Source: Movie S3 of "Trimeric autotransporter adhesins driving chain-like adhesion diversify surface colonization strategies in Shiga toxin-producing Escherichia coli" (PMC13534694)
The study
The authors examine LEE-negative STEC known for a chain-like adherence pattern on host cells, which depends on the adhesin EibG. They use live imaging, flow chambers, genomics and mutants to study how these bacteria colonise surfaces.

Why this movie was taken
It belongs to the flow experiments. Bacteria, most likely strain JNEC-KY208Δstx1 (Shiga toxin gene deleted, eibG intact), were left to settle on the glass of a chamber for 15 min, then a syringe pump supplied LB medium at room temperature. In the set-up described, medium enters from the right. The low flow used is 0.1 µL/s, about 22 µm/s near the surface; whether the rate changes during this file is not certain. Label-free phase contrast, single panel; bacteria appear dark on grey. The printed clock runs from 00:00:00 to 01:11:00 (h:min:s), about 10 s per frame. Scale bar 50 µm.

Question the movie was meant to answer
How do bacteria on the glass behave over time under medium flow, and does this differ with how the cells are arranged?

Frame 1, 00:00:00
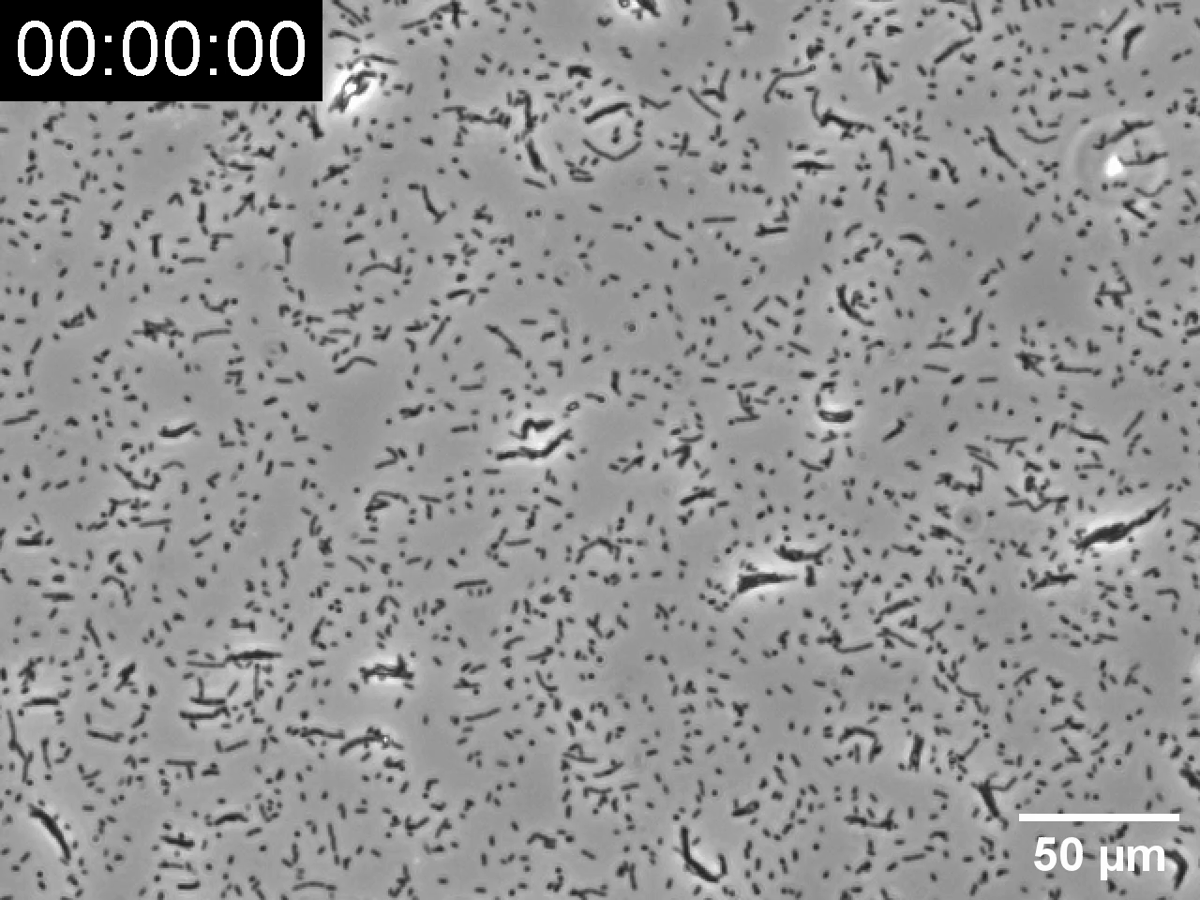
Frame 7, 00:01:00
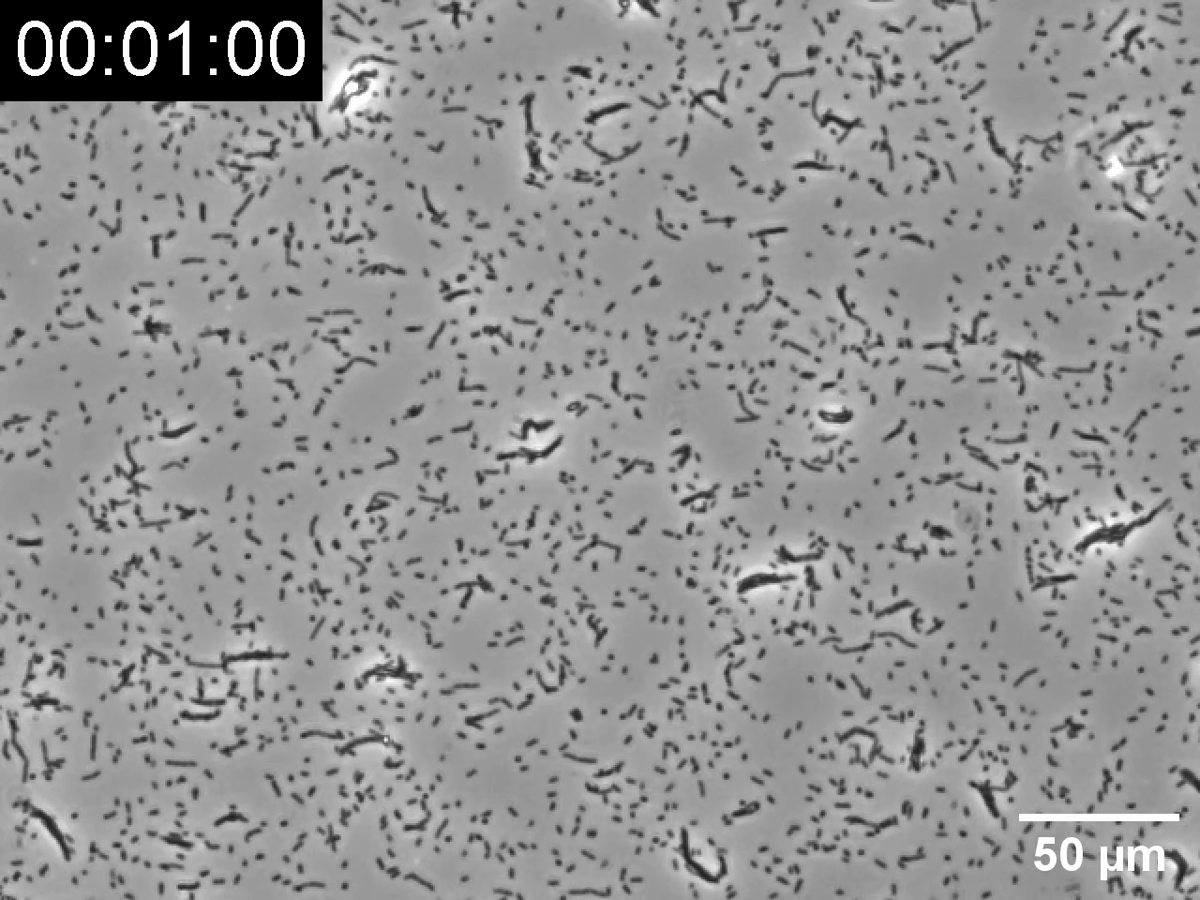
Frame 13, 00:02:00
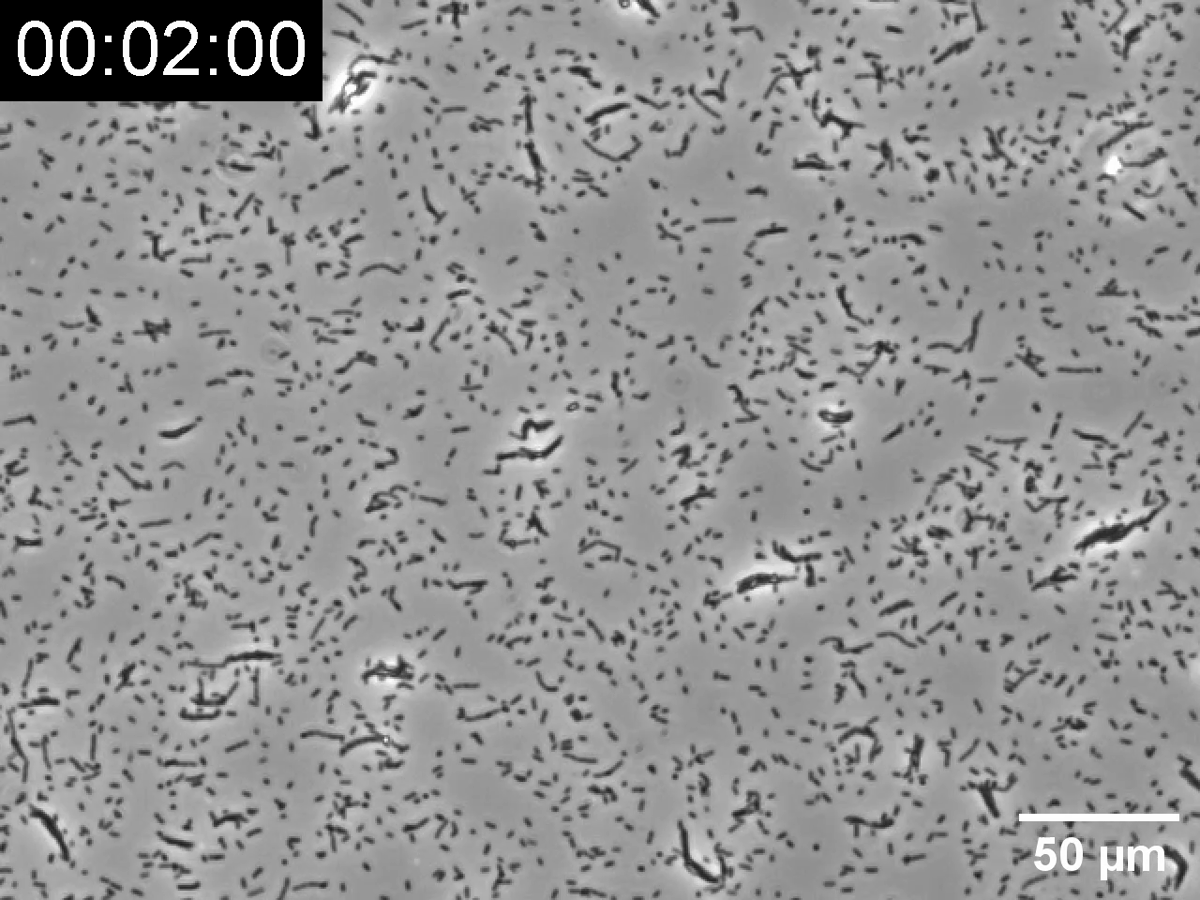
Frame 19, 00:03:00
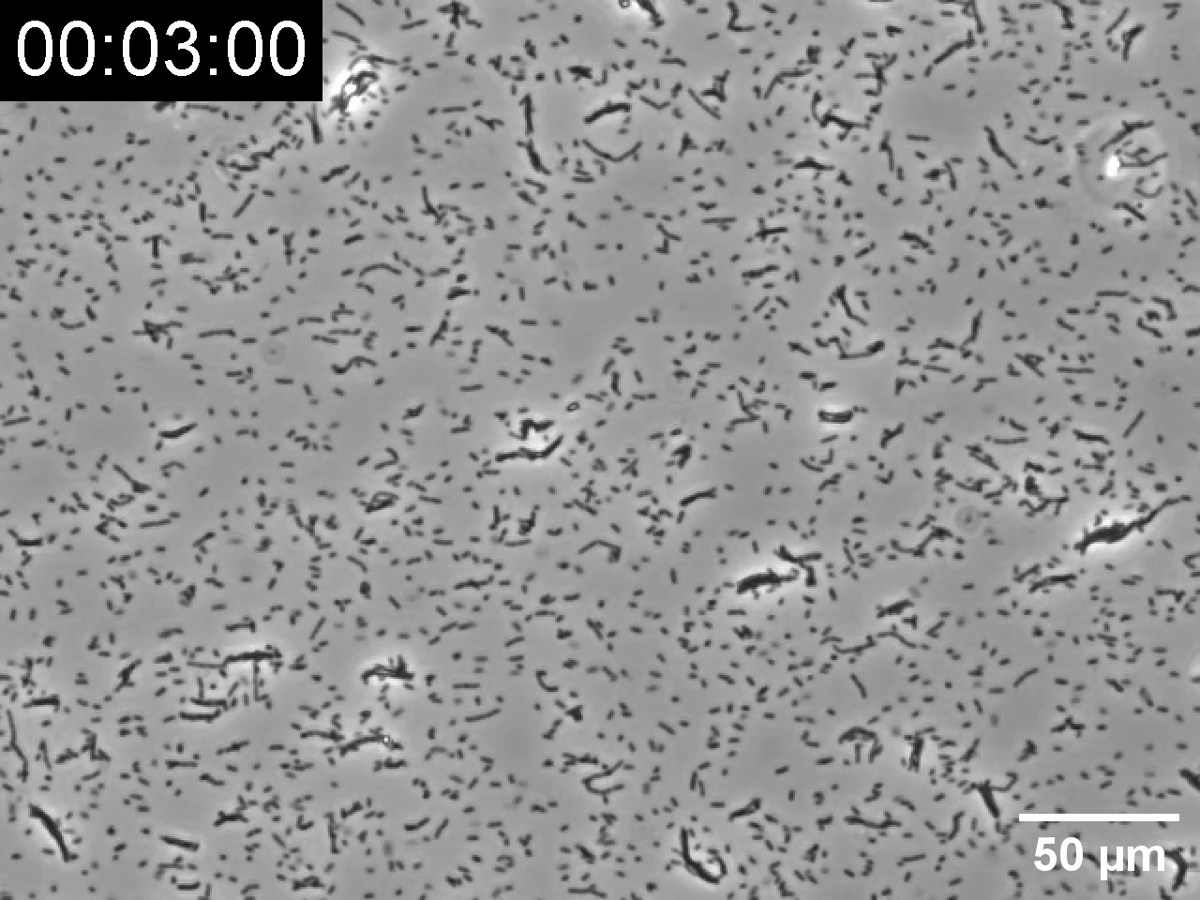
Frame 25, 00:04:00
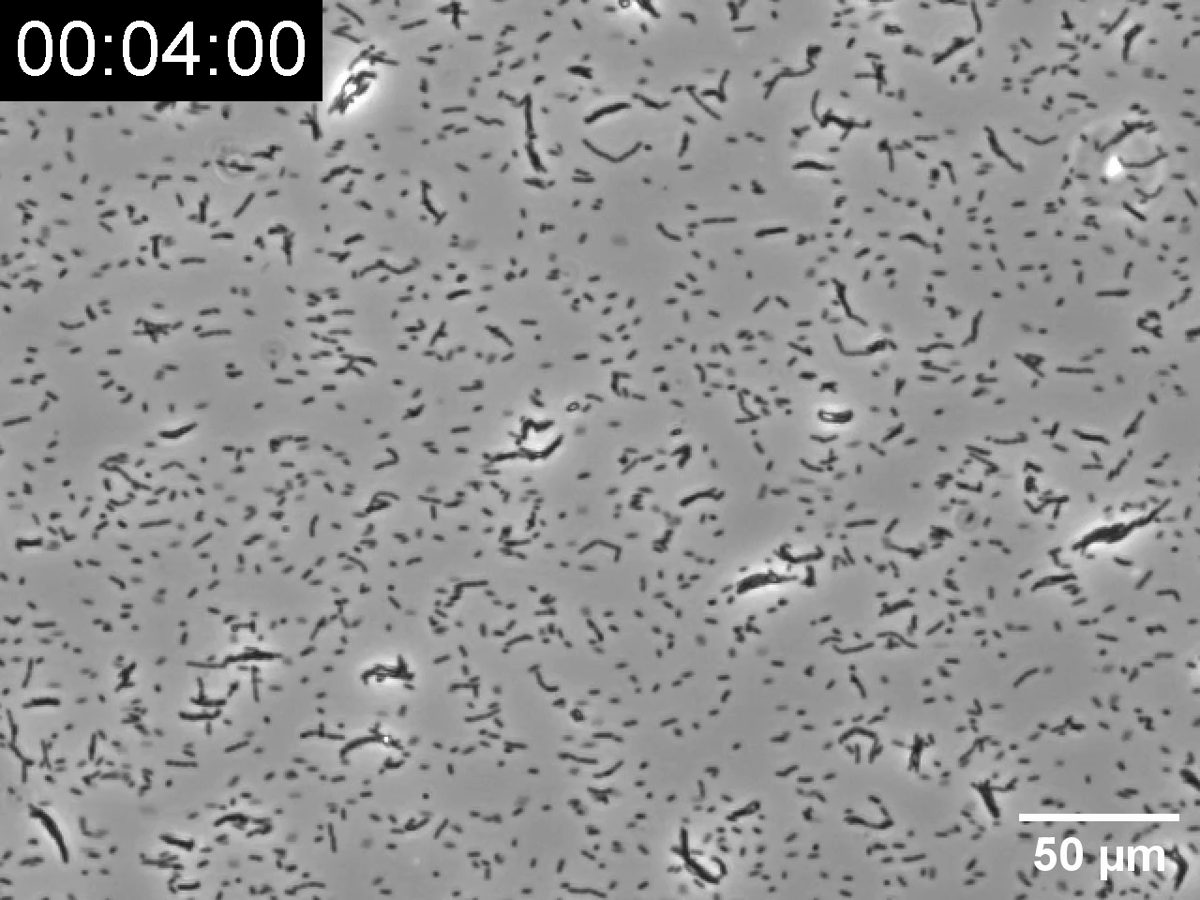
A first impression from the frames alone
Attachment looks all-or-none: most cells never bind in 15 min of settling, and few of the many that pass later are caught. Seen: about 1,000 or more loose cells coexist with a fixed set, nearly nine in ten of which are in place at clock zero. Only a few new cells attach during transport, although loose cells keep arriving for minutes. Once the free cells are gone, the bound set hardly loses anyone. Inference: a graded adhesion strength should give continuing detachment as drag rises. The sharp split suggests two cell states, for example uneven EibG display on the surface, or a contact step that few cells complete. Simple differences in settling, or motility keeping cells off the glass, could produce the same picture.

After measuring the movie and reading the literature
Chains stay under flow; most singles were never stuck
In one movie, 28 of 788 short objects (about single cells) but 137 of 157 objects longer than 8 µm were still in place after ten minutes of gentle flow, so the split the first reader saw is mainly the single-versus-chain difference the authors report, not evidence of two hidden cell states.

What cannot be tested comes first: nothing here measures EibG, re-settles washed-out cells or compares mutants, and none of the four other movies opened shows the settling phase. This is one field of one movie.

The observation mostly stands. Objects fall from 1,444 to 294 within ten minutes. Of 285 retained objects, 250 are in place within two frames, with 0.7% chance overlap. I viewed the other 35: most had been there all along and had pivoted or been crossed; roughly ten look like new catches, and a few are ambiguous. Before flow becomes steady, loose cells stay in the same pattern while jiggling by a micrometre or more. Most were thus unbound before steady flow, not torn off by it.

Reading this as an all-or-none trait goes further than the pixels. Fate follows length: 28 of 788 objects shorter than 3.5 µm are kept, 32 of 288 at 3.5-5 µm, 63 of 195 at 5-8, 82 of 100 at 8-12 and 55 of 57 above 12 µm. Restricting to unbranched, single-file objects changes little, as do other thresholds. This is the paper's own statement that singles are swept away and chains remain. Its Fig 3 could not be opened, only the legend read.

Some measurements favour the first reader. Later loss is nearly nil: four real departures by eye among 285, the other three flagged being false. No loose track from the first two frames held its place for four frames, although the tracker keeps only 52-67% of truly fixed small objects. Near-nil loss at constant low flow, however, does not show uniform strength. In the EibA strain, objects fall from 141 to 80-94 when flow is raised, but that is another adhesin, so it is only suggestive here.

One residue is left. If chain members bound independently at the short-object rate, about 13% of 10 µm chains would stay, not 82%. Even the least favourable baseline predicts 29% against 94%. A shared cause of chaining and sticking, such as uneven EibG, would do this; Eib level does control chain formation (PMC12511318). Faster settling of chains, as with AtaA clumps (PMC5974025), or cooperative anchoring would do so too. The movie cannot separate them.

The observation is sound with corrections, its main content is in the source paper, and the two-state reading is possible but untested. EibG staining on retained and lost cells of equal length would decide.

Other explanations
1. Uneven EibG display, making cells both chain and stick (0.3 as contributor). For: gap over independence; Eib expression level sets chain or clump formation (PMC12511318); sharp dwell split and near-nil later loss. Against: nothing measured here distinguishes the 28 retained short objects from the 760 lost. Untested.
2. Settling: chains reach glass sooner; singles in a low-power, NA 0.3 view need not touch it (0.3 as contributor). For: clumps settle and adhere before singles in AtaA cells (PMC5974025). Against: loose cells are in focus. Not excluded.
3. Motility keeps cells off glass (0.1). Against: patterns persist over 10 s, r about 0.75. Roughly half the loose cells could not be paired within 5 µm (my estimate), so some swimming is not excluded.
4. A rare contact step (0.25). Few catches during flow are weak support: passing cells come from a pool that had already failed to bind and have short contacts.
5. Segmentation or crowding artefact (0.05): chance overlap 0.7%; merging in frame 1 adds false long loose objects, which would lower, not raise, the long-chain fraction.

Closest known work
Nearest: PMC13534694 (source, opened): same experiment and main result; left as new are the time-zero residency count and the retention curve exceeding independent binding. PMC12511318 (opened): Eib level controls chain formation and chain formers adhere better to plastic; no flow, no single-cell retention. PMC5974025 (opened): AtaA clumps rather than single cells settle and adhere; same size preference, other species. PMC11263347 (opened): clonal E. coli under flow with coexisting division/adhesion subpopulations; different trait. PMC5491521 (opened): multi-tether binding becomes irreversible and tether strength varies between cells of one strain; no chains. PMC4352079 (search abstract only): agitation lowers EibG expression, in bulk.

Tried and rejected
First script returned nothing, rerun lighter. Global cross-correlation of loose cells: zero-lag peak dominates, uninformative. Overlap tracking for brief binding: positive control only 52-67%, so inconclusive. Length-dependent late loss, 7/62 against 0/223: rejected as a statistic because 3 of 7 are false on viewing. Object decline 289 to 257 over frames 90-410 reads as merging by growth, not detachment. Count of 35 late arrivals rejected as inflated. S4 loss of covered area at high flow: breakage and alignment confound it. Single-file filter as a clump artefact check: gradient unchanged.

